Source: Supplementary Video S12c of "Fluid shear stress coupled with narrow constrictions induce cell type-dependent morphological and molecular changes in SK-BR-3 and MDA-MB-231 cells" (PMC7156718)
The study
The authors drive suspended human breast cancer cells, epithelial-like SK-BR-3 or mesenchymal-like MDA-MB-231, by pressure through PDMS microchannels that imitate blood capillaries, and examine their transit, shape, DNA damage and gene expression.

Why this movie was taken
It is one of a set showing an MDA-MB-231 cell in different channel designs. Here the design is "Confined – type 2": a channel 420 µm long and 15 µm high, with 7 constrictions, each 40 µm long and 6 µm wide at the narrowest, separated by chambers 20 µm long and 26 µm wide. Applied pressure is 10 kPa. Suspended cells are about 15 µm across. The walls are coated with PLL-g-PEG to be non-adhesive, and the chip is kept at 37 °C. Single panel, transmitted light, no fluorescent marker; the channel runs horizontally. 100 frames per second; the printed clock runs from 0.00 to 2.11 s. Scale bar 20 µm.

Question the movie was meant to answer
How do the position, speed and shape of a flow-driven cell vary over time along a channel with repeated constrictions?

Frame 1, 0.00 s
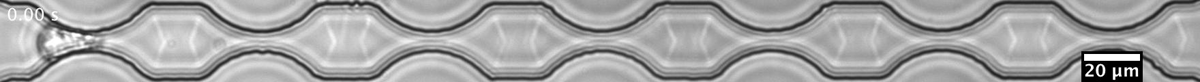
A single MDA-MB-231 cell, a mesenchymal-like breast cancer cell, is being forced through a capillary mimic and is already partway into the first of seven constrictions. Its rear is still broad, roughly 12 µm across and rounded against the converging walls, while its front has been drawn into a narrow tongue whose tip lies about 4 µm past the narrowest point, making the cell about 24 µm long. All the chambers ahead are empty.

The driving force is the 10 kPa pressure, not crawling: the coating denies the cell adhesion, and active migration would be far too slow over two seconds. When a cell plugs a throat, part of the pressure falls across it and pushes it in. From other work, resistance comes from the cortical actomyosin shell, the viscous cytoplasm, intermediate filaments and, above all, the stiff nucleus, which is probably wider than the 6 µm gap. The textured interior does not let me place the nucleus, though it may lie in the bulky rear.

The experiment asks whether each squeeze costs the cell the same time, and whether it rounds up in the short chambers or carries its deformation forward, as a viscoelastic body would if recovery were slower than transit.

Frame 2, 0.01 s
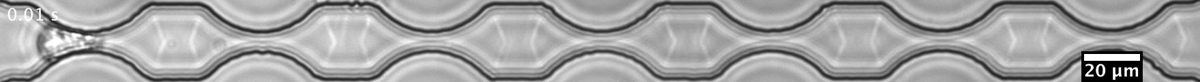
The cell is held at the mouth of the first constriction, and neither its rounded rear nor its tapered front moves measurably over these 10 ms. The rear edge keeps its position and curvature to within a few tenths of a micrometre. Covering the 420 µm channel in the clip's roughly 2 s would take an average of about 2 µm per frame, so the cell is now advancing far more slowly than that, if at all.

The front is already drawn out while the bulk waits outside. This fits a body whose easily deformed part has entered, leaving the pressure to work against a stiffer or wider remainder. Further entry probably depends on slow viscoelastic creep as the cortex and cytoplasm yield, perhaps with the nucleus as the limiting part, though it cannot be identified here. Wall friction could also contribute, but the non-adhesive coating should keep it low. One frame interval cannot distinguish a true arrest from very slow creep.

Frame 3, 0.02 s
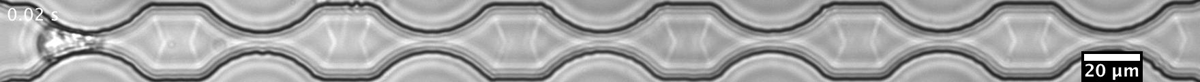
The MDA-MB-231 cell is still held at the mouth of the first constriction. Its rounded rear and tapered front keep the same position and outline as 10 ms earlier, and the first chamber ahead remains empty. The hold has now lasted at least 20 ms, about two frames, with no measurable advance, which strengthens the case that entry is slow compared with the roughly 2 µm per frame the cell must average to cross the channel.

A body that merely deformed elastically would be expected to settle quickly into a new shape under steady pressure and then stay lodged. If this cell goes on to enter, the delay would instead point to gradual yielding of its cortex and cytoplasm, or to slow squeezing of the nucleus. These frames cannot separate those possibilities, because any creep so far is below what can be resolved.

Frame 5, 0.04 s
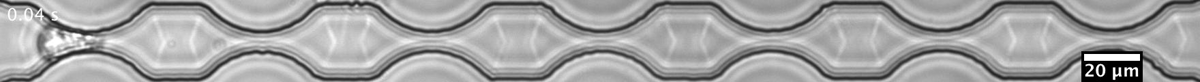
The MDA-MB-231 cell is still wedged in the first constriction, with its rear, flanks and leading tip shifted by no more than about 0.1 µm, so it has now been held for at least 40 ms under 10 kPa. Its tip already lies a few micrometres past the narrowest point, with the broad rear still upstream.

That places the likely bottleneck not in the leading cytoplasm, which has already fitted through the gap, but in the bulk behind it. In micropipette aspiration, a cell that behaves like a simple liquid drop under cortical tension tends to flow in once its projection is long enough. A pause with the tip already through therefore suggests added resistance, perhaps the nucleus or a dense cytoskeleton, or yielding too slow to resolve over 20 ms.

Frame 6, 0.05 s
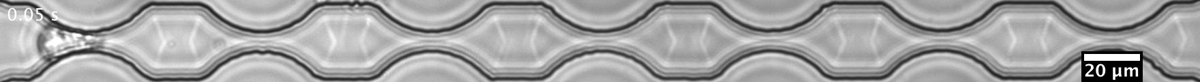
The MDA-MB-231 cell remains lodged in the first constriction, its outline unchanged to the eye, yet it is not quite at rest: since the start its rear and front have both crept forward by about 0.13 µm in 50 ms. That is near 2.6 µm/s, some seventyfold slower than the average of about 200 µm/s needed to cross the channel in this clip. The cell is therefore yielding very slowly under steady pressure rather than being fully stopped.

Cell stiffness may not be the only cause. The throat is rectangular, so a rounded cell probably leaves gaps at its corners, where leaking fluid would lower the pressure drop across it. The empty constrictions downstream also take a share of the 10 kPa. The force on the cell is therefore probably below the full applied value, and the slow entry alone cannot be converted into a stiffness.

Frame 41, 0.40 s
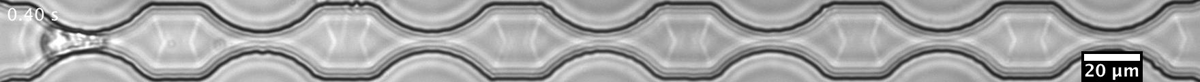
The MDA-MB-231 cell keeps creeping into the first constriction. Over 0.35 s its rear edge has advanced about 1.3 µm down the narrowing entrance and its leading tip about 1.8 µm, near 4 and 5 µm/s, so the cell is lengthening slightly as it goes in. That is still far below the roughly 200 µm/s needed on average to cross the channel.

This slow gain under steady driving pressure favours gradual yielding over a purely elastic plug, which should have settled almost at once. In T cells drawn into micropipettes, a fast elastic entry, typically under 0.1 s, is followed by slower viscous flow (PMC10225623), and this cell may be in such a second phase. The cortex, the cytoplasm and perhaps the nucleus are probably deforming as material shifts forward from the still-rounded rear, though the nucleus cannot be identified. Sliding against the walls could contribute, but would not by itself lengthen the cell. The advance continues through the last 50 ms at much the same rate, so there is no new stall.

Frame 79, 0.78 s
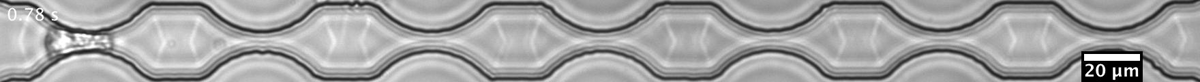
The MDA-MB-231 cell keeps creeping into the first constriction, and its pace has not clearly changed. Over 0.38 s the rear edge advanced about 1.5 µm, again near 4 µm/s, and the front about 1.9 µm, near 5 µm/s. The leading end now looks blunter, spreading where the channel begins to widen about 8 µm beyond the narrowest point.

A solid-like body would be expected to slow as it approached its final shape, so a roughly constant rate over 0.8 s leans toward viscous flow of the cytoplasm and cortex, with material probably passing through the gap to fill the front. The front still outruns the rear, and the cell has lengthened by just under 1 µm since the start, which sliding of an unchanged cell would not give, although some sliding may accompany the flow. No nuclear boundary is visible.

The rear still lies about 16 µm short of the throat. At this rate it would need about 4 s to get there, so crossing the channel before the clip ends would require a sharp acceleration.

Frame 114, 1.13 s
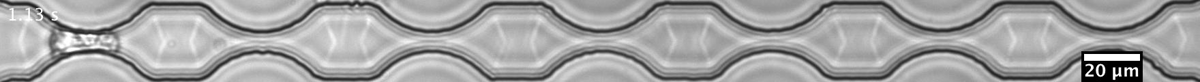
The MDA-MB-231 cell is still yielding into the first constriction, at first no faster than before and then with a slight upturn. Over 0.35 s its rear edge moved about 1.4 µm down the entrance and its front a little under 2 µm, averaging 4 and 5 µm/s as in the previous interval, but the rear's pace rose to about 5 µm/s over the last 0.13 s. Its length stays close to 25 µm, so this is mostly forward transfer rather than stretching.

The cell is becoming hourglass-shaped: its rear is flatter and narrower, while its blunt front fans out along the diverging walls about 10 µm past the throat. A real acceleration would fit a balance shifting in the cell's favour, because less bulk remains to be squeezed and the widening exit lets the front relax its curvature, lowering the back-pressure from cortical tension. Cortical softening under load could do the same. The absence of slowing further weakens the elastic-plug explanation, although wall sliding remains possible and the nucleus still cannot be located.

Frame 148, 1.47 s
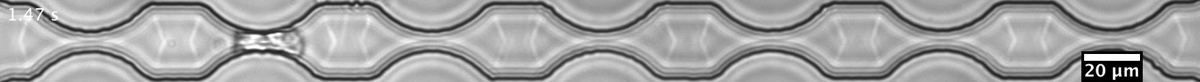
The MDA-MB-231 cell has broken free of the first constriction, crossed the first chamber and is already well into the second. Release was a runaway rather than one jump: the rear sped up from about 5 to about 15 µm/s by 1.3 s, exceeded 100 µm/s at 1.36 s while still some 9 µm short of the throat, and passed through at well over 1000 µm/s between 1.38 and 1.39 s. Geometry probably fed this, since ever less bulk remained upstream and the widening exit held the front back less; a nucleus slipping through could contribute, unseen.

In the chamber, crossed in about 0.03 s, the cell recoiled partway, shortening from about 25 to 21 µm and broadening to roughly 15 µm, so part of its deformation recovers quickly. Even so, it filled the second throat within about 20 ms, slowed to 80–120 µm/s, then sped up again.

The last stretch of rear entry took about 0.04 s, against nearly 0.2 s in the first throat, and the earlier stage that had cost over 1 s almost vanished. Incomplete rounding would make re-entry cheaper. Cortical actin disrupted by the first squeeze, or a nucleus already deformed, could also contribute, but neither is visible here.

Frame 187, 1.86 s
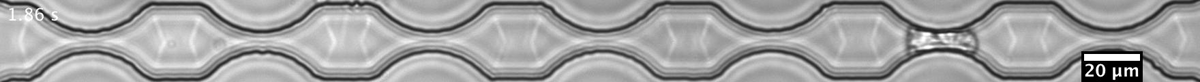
The MDA-MB-231 cell has passed four more constriction-chamber units and is now threading the sixth throat, so the long delay belonged to the first squeeze alone. It advanced about 240 µm in 0.39 s, near 600 µm/s or roughly 0.1 s per 60 µm unit, against about 1.37 s at the first.

The cell repeats one cycle in every unit. It leaves a throat at well over 1000 µm/s, slows to 400–600 µm/s in the chamber, where it shortens to about 20–23 µm, broadens to 13–16 µm and tilts with its leading end against the same wall, then swings onto the axis and shoots into the next throat, where it brakes. Its slowest pace there rises from about 80 µm/s in the second throat to 95–120 in the third and fourth and 140–180 in the fifth and sixth. Most of the gain thus came with the first squeeze, but re-entry kept getting easier, roughly twofold.

The cell recovers only part of its shape in each 0.03–0.04 s chamber, which supports incomplete relaxation. Because it is repeatedly re-squeezed from a tilted and already broadened shape, retained alignment is unlikely to be the whole reason; progressive softening of the cortex or nucleus is possible, but unseen.

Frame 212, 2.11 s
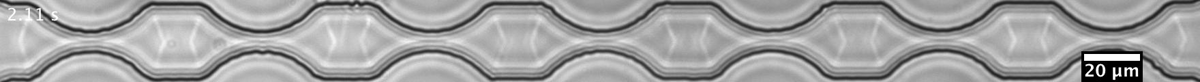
The MDA-MB-231 cell has cleared the sixth and seventh constrictions and left the field, completing its transit. It tilted and shortened in the sixth chamber as before, braked to about 170 µm/s in the seventh throat at 1.94–1.96 s, emerged tilted toward the same wall at 1.98 s, and was gone by 2.01 s. The rear therefore covered over 100 µm in 0.15 s, about 700 µm/s, with no stall like the first.

About two-thirds of the visible transit was thus spent entering one throat. The likeliest reading is that the first squeeze paid for slow yielding of cortex, cytoplasm and perhaps nucleus, and that the cell reached each later throat before recovering fully. In HL60 leukaemia cells allowed to recover completely, entry into a second constriction was unaffected by the first (PMC4778142), which fits a benefit that depends on incomplete recovery. Cytoskeletal softening would give the same pattern.

The cell left no visible fragments or adherent residue, consistent with weak wall adhesion and no gross rupture. Smaller membrane, nuclear or DNA damage would be invisible here, as would any later recovery of shape.

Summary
Pressure, not crawling, drives this MDA-MB-231 cell; its transit time depends on how fast its body yields to fit each 6 µm throat. From 0.00 s it sat in the first constriction, tip already through and bulk upstream. What looked like a hold was slow creep, about 3–5 µm/s to 1.13 s, while its rear narrowed and its front fanned out beyond the throat. Creep then ran away, through about 15 µm/s at 1.3 s to over 1000 µm/s at 1.38 s. The cell then averaged near 600 µm/s, about 0.1 s per unit, repeating one cycle: braking in the throat, shooting out, tilting and partly rounding in the chamber, realigning. It left the field by 2.01 s.

Cortex, cytoplasm and probably nucleus yielded slowly once, and the cell likely reached later throats before recovering fully. Lasting softening would look similar, and no nucleus or cytoskeleton is visible.

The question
Position advances in two regimes: about 1.37 s of creep in the first entrance, then six further constrictions in about 0.6 s. Within the fast regime speed oscillates: slowest at 80–180 µm/s as the rear enters each throat, well over 1000 µm/s on leaving, and 400–600 µm/s in the chambers. Shape goes from broad-backed and tapered to an hourglass about 25 µm long. It then alternates between that hourglass and a shorter, broader, tilted body of about 20–23 by 13–16 µm in the chambers. The movie answers clearly for position and speed; chamber shapes are softened by motion blur. It shows one cell, already partly entered at the start, so the first delay is a minimum.

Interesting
First, the first squeeze brings most of the benefit, but not all. The last stretch of entry took nearly 0.2 s in the first throat, about 0.04 s in the second and about 0.025 s by the seventh. This could mean retained shape or progressive softening. I am confident of the large first step, less so of the later trend in one cell. The authors' companion movies show the same dominant first delay: an SK-BR-3 cell in this design at 1 kPa waited about 35 s at the first throat, then took about 0.14 s per unit. HL60 cells that recovered fully entered a second constriction no more easily, and actin disruption sharply shortened entry (PMC4778142). Lengthening the chambers would measure recovery; actin or lamin A/C perturbation would identify the component.

Second, creep accelerated progressively for over 0.2 s before release, and the cell sped up at a similar rear position in every throat. That points to geometry, with less bulk left to squeeze and a widening exit, rather than to one hidden event. A nucleus clearing the gap is a guess, and an upstream pressure change is not excluded. Imaging Hoechst-labelled nuclei with pressure recording would test it.

Third, the cell tilted toward the same wall in successive chambers, then realigned before each throat, so alignment need not be retained for easy passage. Either a slight channel asymmetry or a lasting asymmetry of the cell could set the side. The tilt is clear; its cause is unknown. Tracking tilt in many cells, with tracer beads mapping flow, would test it.

